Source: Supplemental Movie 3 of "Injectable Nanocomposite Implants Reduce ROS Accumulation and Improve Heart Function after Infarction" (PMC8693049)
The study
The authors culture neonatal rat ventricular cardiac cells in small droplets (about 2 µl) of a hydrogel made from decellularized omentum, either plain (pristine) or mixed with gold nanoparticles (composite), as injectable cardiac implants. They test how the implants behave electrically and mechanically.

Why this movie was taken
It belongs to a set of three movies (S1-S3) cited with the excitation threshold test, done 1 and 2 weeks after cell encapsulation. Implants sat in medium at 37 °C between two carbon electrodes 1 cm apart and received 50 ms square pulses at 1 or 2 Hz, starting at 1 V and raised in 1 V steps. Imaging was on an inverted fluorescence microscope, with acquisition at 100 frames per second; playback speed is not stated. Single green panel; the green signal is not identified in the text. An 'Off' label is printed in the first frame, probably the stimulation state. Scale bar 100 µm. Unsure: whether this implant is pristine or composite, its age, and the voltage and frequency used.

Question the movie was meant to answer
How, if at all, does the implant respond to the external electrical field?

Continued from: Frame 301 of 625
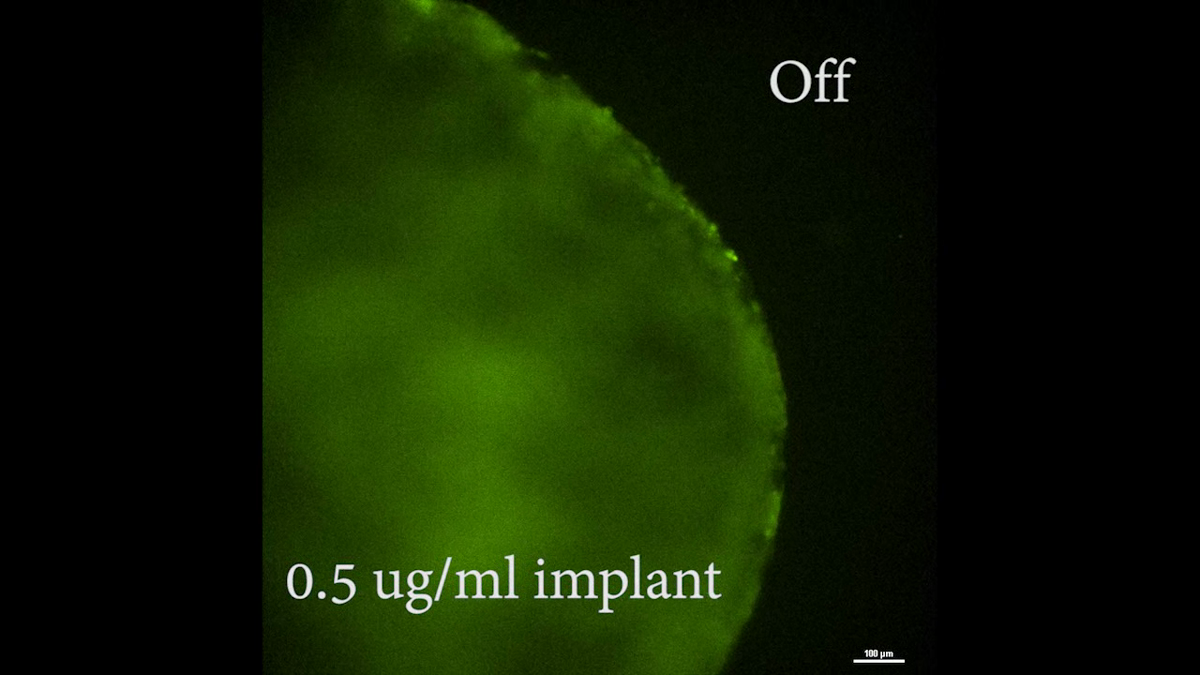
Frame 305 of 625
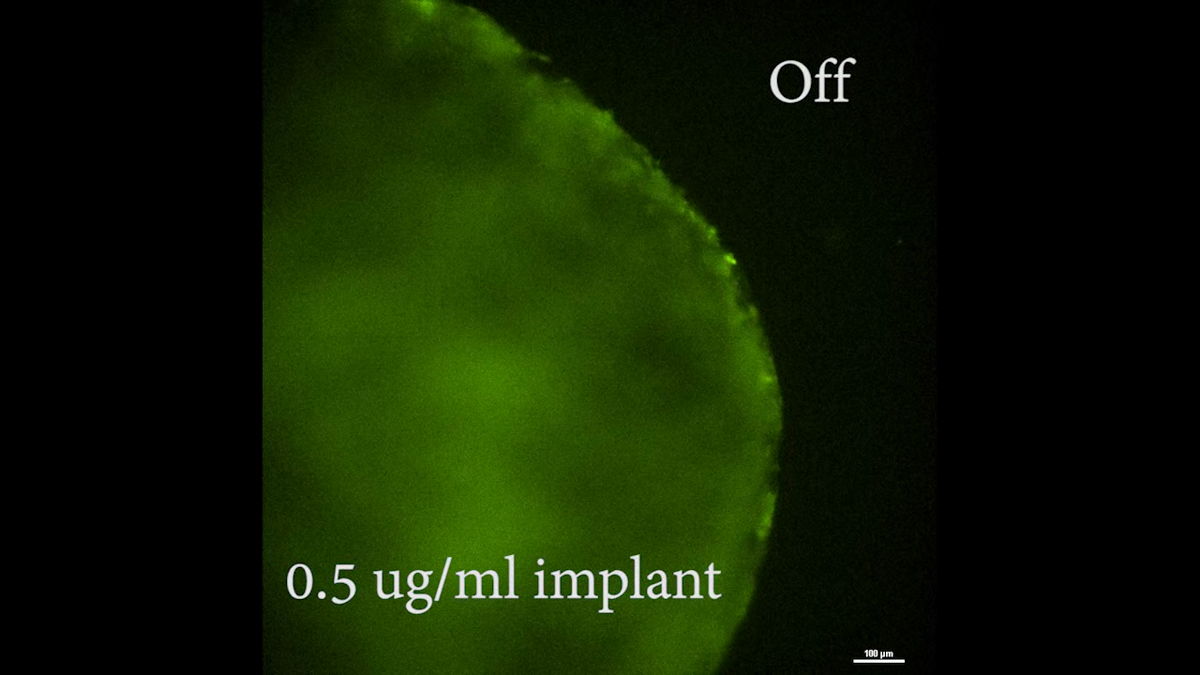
The implant contracts again while the label still reads "Off", which ends the silence after the pulses. The edge cell above the lower cluster jumps by nearly 40% at frame 303, when the margin has moved about 3 µm; the margin is then drawn in by roughly 9 µm by 305. At the inferred 25 frames per second this is under 0.2 s, which suits a calcium rise followed by myofilament shortening.

This beat is spatially different from those under "1 Hz". The rim from the brightest cell down to the lower cluster lights up promptly, but the uppermost rim barely brightens or draws in, whereas at the same stage of the 1 Hz beats it was already doing both. A field acts on all cells at once; excitation that starts at one place must spread through gap junctions. The beat therefore probably arose spontaneously in cells along the lower part of the rim and reached the upper tissue weakly or not at all. A renewed pulse with a late label remains possible, and a label change within a few frames would favour it.

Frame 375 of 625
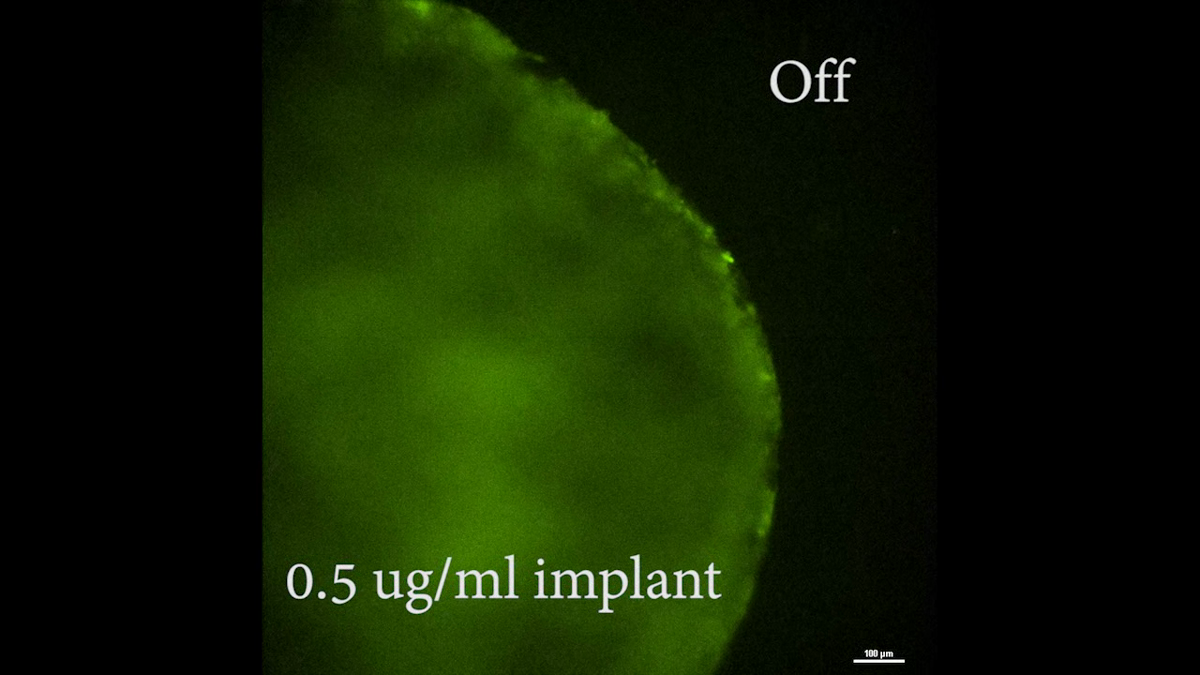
The implant relaxes and then contracts again while still labelled "Off". The earlier contraction is deepest at about frame 309; its margin is nearly back out by 317 and creeps outward through 371, then is drawn in by about 13 µm by 375. No label change followed the first of these beats, so it was almost certainly spontaneous: the cells can fire themselves, beginning about 3.2 s after the last 1 Hz beat began at the inferred 25 frames per second. Slow pacemaker depolarization or spontaneous calcium release in some cardiomyocytes could be the source.

The two beats deform the tissue differently. In the spontaneous one, the upper flank and the brightest cell were pulled mainly along the margin, toward the most outward point, as if only the lower tissue were shortening. At 375 they move inward, and the uppermost rim brightens with the rest, as in the beats under "1 Hz". The second beat is therefore probably the first response to renewed pulses, ahead of the label. In both, the edge cell above the lower cluster brightens before most of the movement and fades during rest, as calcium would.

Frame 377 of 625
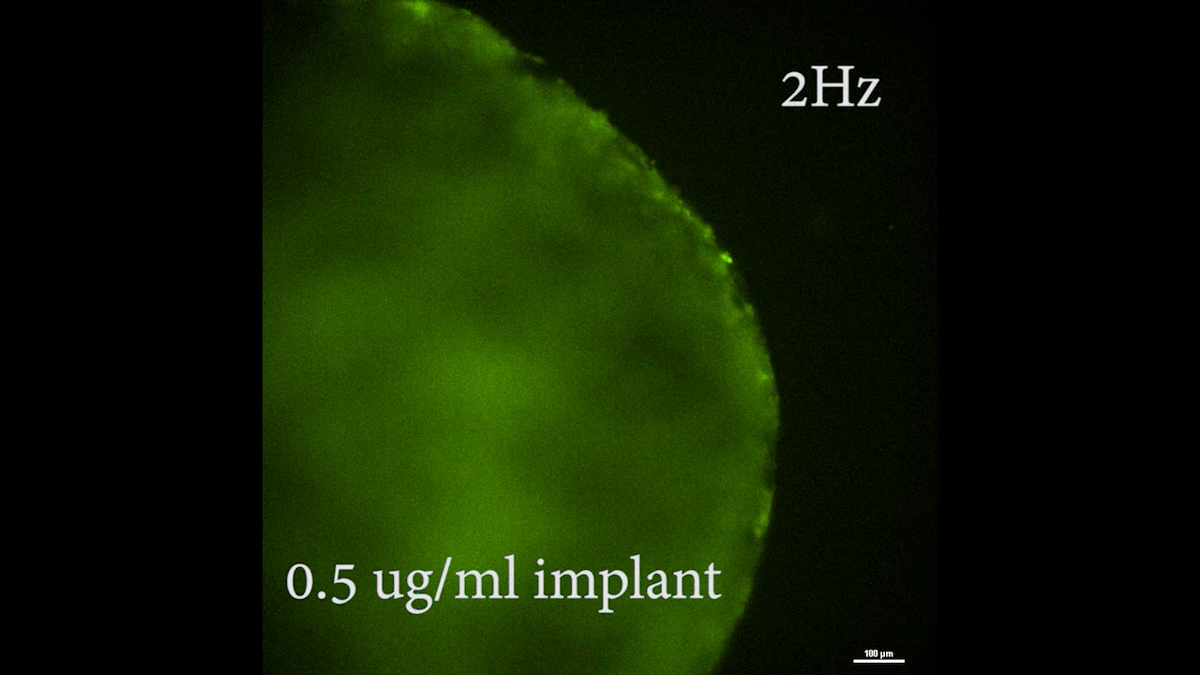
The implant is still shortening as the label changes to "2Hz": its margin, already drawn in at frame 375, moves inward by roughly another 4 µm by frame 377, both beside the brightest cell and at its most outward point. The myofilaments are therefore probably still building force rather than relaxing.

The label changes at frame 376, just after this contraction began, much as the "1 Hz" label trailed the contraction near frame 127. Together with inward movement along the whole rim, this makes the first 2 Hz pulse the likely trigger, with the label slightly late, and leaves the contraction near 305 as the clearest self-generated beat.

Capture at 2 Hz should produce beats about every 12-13 frames at the inferred 25 frames per second. The cells would then have only half as long to clear calcium and regain excitability, so missed or weaker beats would show a limit on recovery.

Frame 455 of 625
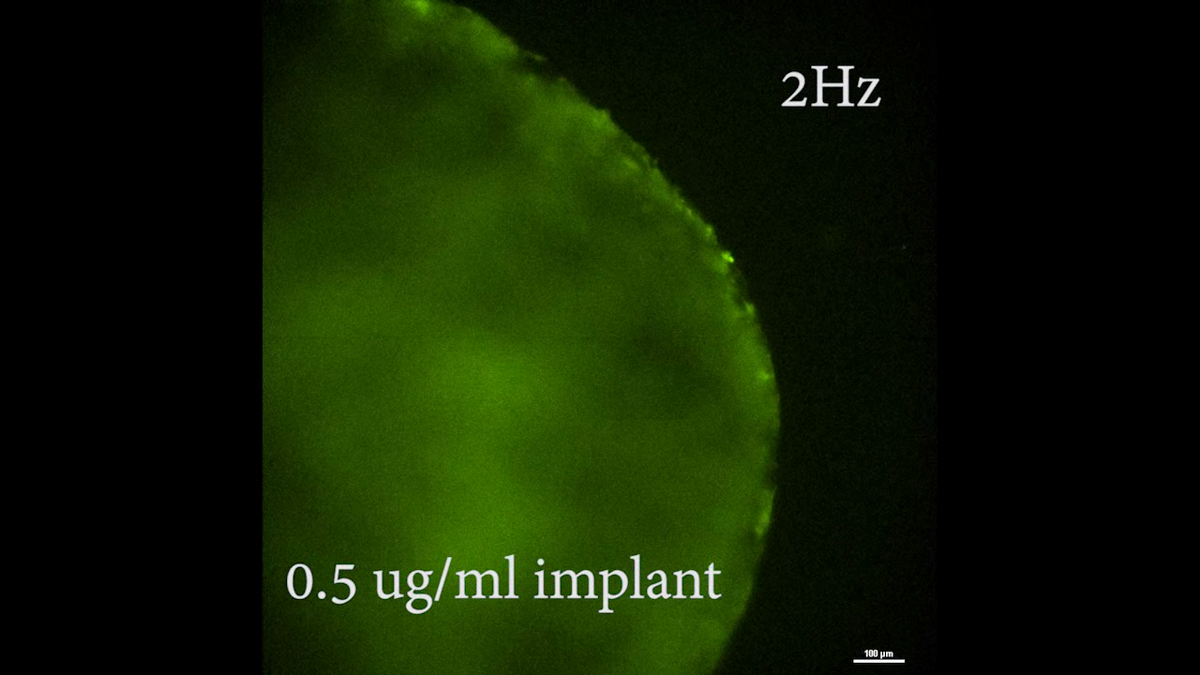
The implant follows the faster pulses beat by beat but no longer relaxes fully between them. After the contraction that began just before the "2Hz" label, deepest at about 379, the margin shortens again at about 389, 403, 415, 427, 441 and 453. That is close to the 12-13 frames expected for one beat per 2 Hz pulse, and half the spacing seen under "1 Hz", whatever the playback rate.

The strokes are smaller, about 6-8 µm against 12-16 µm before, and the margin recovers only to about 6-9 µm short of its resting position. The edge cell above the lower cluster flashes with every beat, and between flashes falls only to about 1.35 times its resting brightness, against 1.2 times at 1 Hz. In rat ventricular myocytes faster stimulation raises diastolic calcium [PMC5556151], so residual calcium probably keeps some cross-bridges attached.

The second beat is the weakest, about 3 µm: the edge cell flashes and the lower rim shortens slightly, but the upper margin keeps lengthening. The upper tissue was probably still recovering its excitability or contractility. Later beats include it again, so the tissue adapted within about two cycles.

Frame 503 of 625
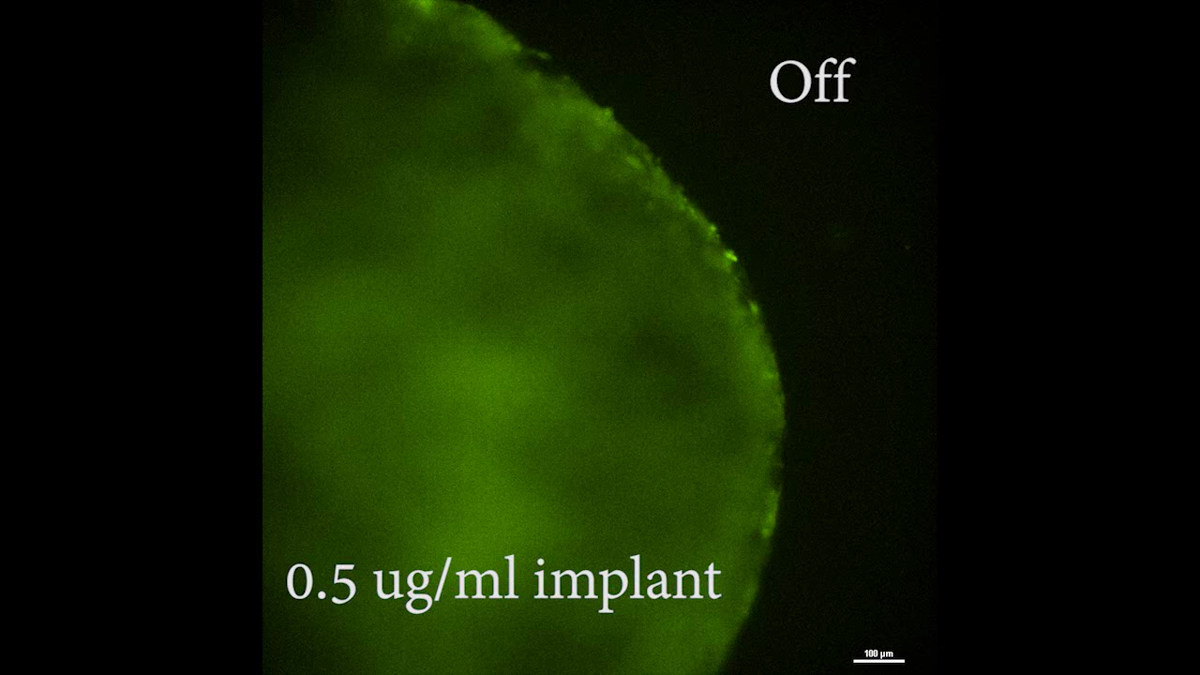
The implant keeps one beat per 2 Hz pulse until the pulses stop, then relaxes fully. The margin is deepest at about frames 465, 477 and 489, with strokes of 6-8 µm between, which makes ten beats since the one that began just before the "2Hz" label, the number expected in 5 s. The last flash of the edge cell above the lower cluster begins near 486; no further one starts near 498, and the label reads "Off" by 501. Alternate-beat capture is therefore excluded for this part of the rim.

The margin then sits roughly 10 µm farther out at frame 503 than at 455, beyond the furthest point it reached between 2 Hz beats, so the tissue had indeed stayed partly shortened. The edge cell falls below its between-beat level at the same time, from about 1.35 toward 1.2 times rest, which supports residual calcium as the cause. With half a second between pulses, SERCA and the sodium-calcium exchanger probably could not finish clearing calcium, so active tension carried into each next beat.

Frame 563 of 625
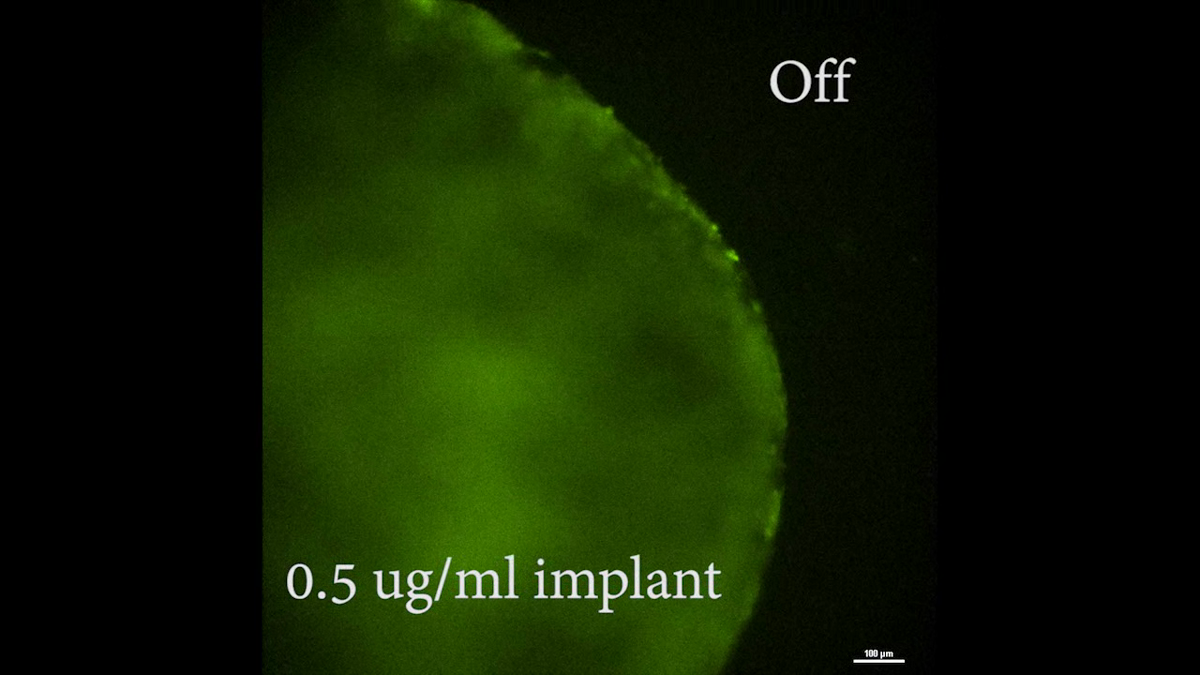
The implant returns to mechanical rest after the 2 Hz pulses. Under "Off" its margin shows no inward stroke, only a slow outward creep of about 4 µm. At the inferred 25 frames per second this quiet lasts about 2.4 s, long enough for nearly five beats of a continuing 2 Hz rhythm. A second return to quiet strengthens the case for capture, although the beat near 305 came about 2 s after the previous "Off" label, so slow self-firing remains possible.

The edge cell above the lower cluster keeps fading and reaches its resting brightness by about frame 540, as expected while residual calcium is cleared. The creep is faster while it fades, so its early part is probably the last active tension letting go. The remainder continues once the cell is at rest, and a slower creep was already present before any pulse, so viscoelastic recovery or swelling of the hydrogel probably contributes. The speck in the medium drifts about 25 µm while the tissue barely moves, so it follows the fluid rather than the field.

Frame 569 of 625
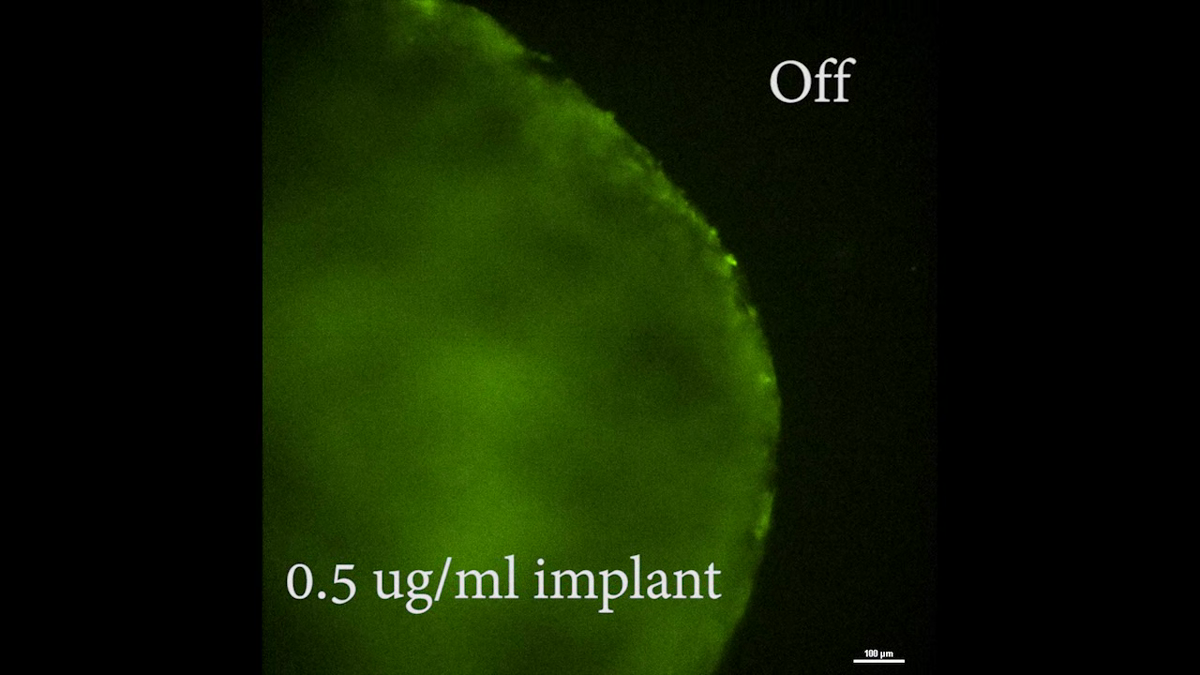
The implant contracts again under the "Off" label, about 2.5 s after the label returned at the inferred 25 frames per second. The edge cell above the lower cluster brightens abruptly at frame 564-565, by nearly 40%, while the margin has hardly moved. The margin then draws in through 567, reaching about 12-13 µm by 569. Light before movement is again the order expected when calcium floods the cytosol and myofilaments shorten roughly 0.1 s later.

The tissue behind the lower rim brightens too, by several per cent, but the uppermost rim barely does. The brightest cell is pulled mainly along the margin, toward the most outward point, while the lower cluster moves inward. This is the pattern of the beat near 305 and differs from every beat at 1 Hz, in which the upper flank also drew inward.

The beat is therefore probably spontaneous, from the same lower source, with excitation spreading poorly into the upper tissue. Slow pacemaker depolarization or spontaneous calcium release could start it. A renewed pulse with a late label is less likely but needs the next frames to exclude.

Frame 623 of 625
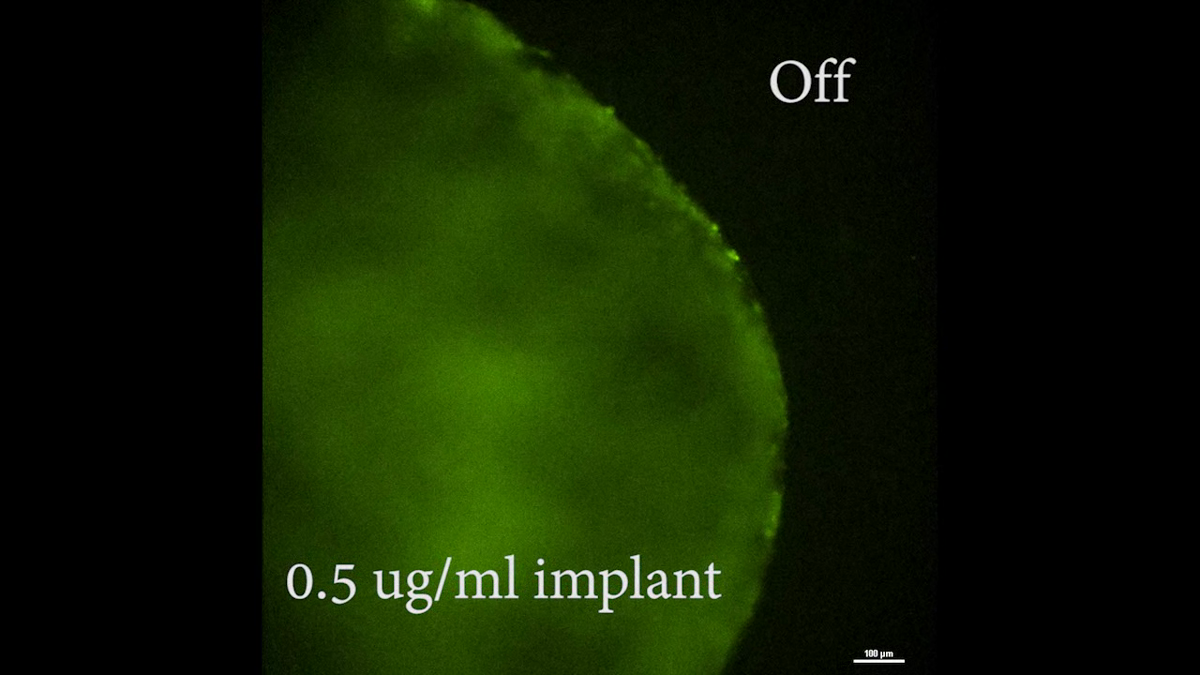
The implant completes a single beat without the field: shortening peaks at about frame 571, roughly 13 µm from rest, then the margin recovers more than two thirds of this by 579 and nearly all by 587, and only creeps outward through 623. The label stays "Off" for more than 2 s at the inferred 25 frames per second, so the beat near 564 was almost certainly spontaneous, like the one near 305.

The edge cell above the lower cluster dims more slowly than the tissue lengthens and is close to its resting level only by about 623. Having brightened before shortening, it behaves as a calcium signal should, with reuptake into the sarcoplasmic reticulum probably ending the contraction, though the dye remains unidentified.

Both escape beats began about 3.1-3.2 s after the last paced beat had begun and share the same uneven pattern, so they probably have one source that fires slowly on its own, while the field overrides it at both 1 and 2 Hz. The quiet of almost 5 s before any pulse suggests that this self-firing is irregular or is promoted by pacing. Voltages are not shown, so the movie cannot show whether gold lowers the threshold.

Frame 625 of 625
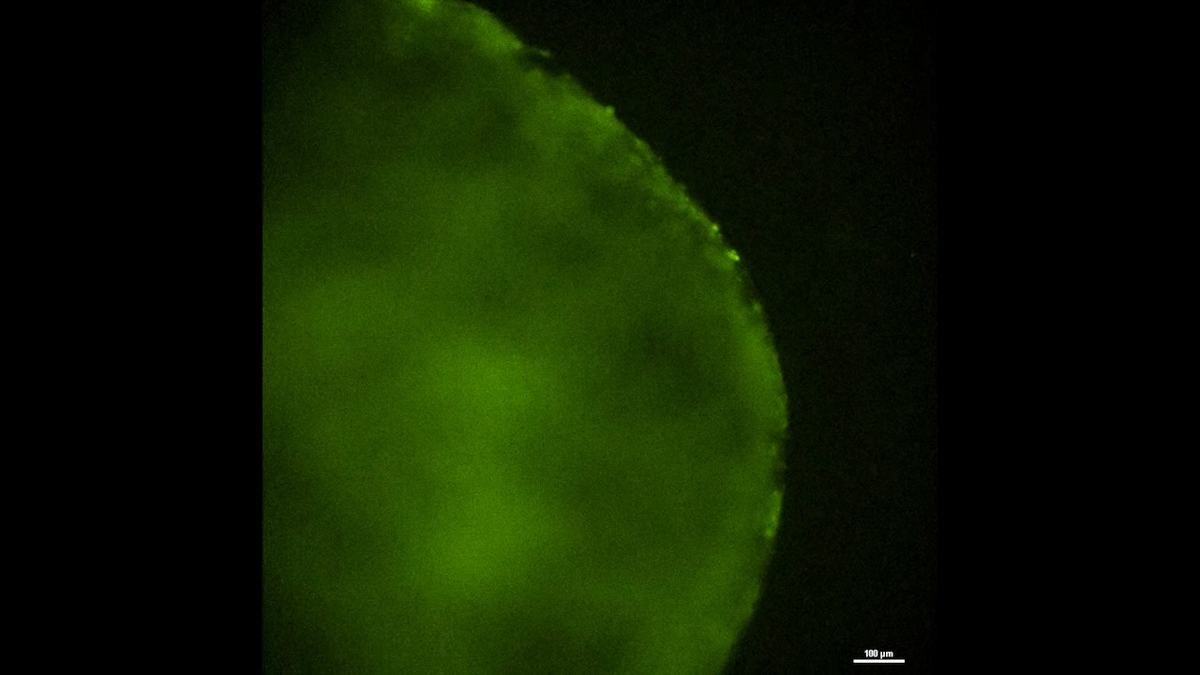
The implant ends the movie at rest. Its margin and the bright edge cells hold their positions, and neither the rim nor the deep tissue shows a flash beyond noise, so the cardiomyocytes are probably in diastole, with calcium stored and the myofilaments slack. Both captions disappear by frame 624, which leaves the stimulation state of the last two frames unstated. The unchanged tissue gives no sign of a new pulse, but the interval is too short to exclude one.

The rate of 25 frames per second was inferred from one beat per 1 Hz pulse, so that spacing alone cannot prove one-to-one capture. The ratio can be used without it: beats came every 25.0 frames under "1 Hz" and every 12.5 under "2Hz", with five and ten of them, so doubling the pulse rate doubled the beat rate. Together with quiet or isolated beats under "Off", this makes the implant an excitable tissue that follows the field at both rates, with sparse self-firing of its own.

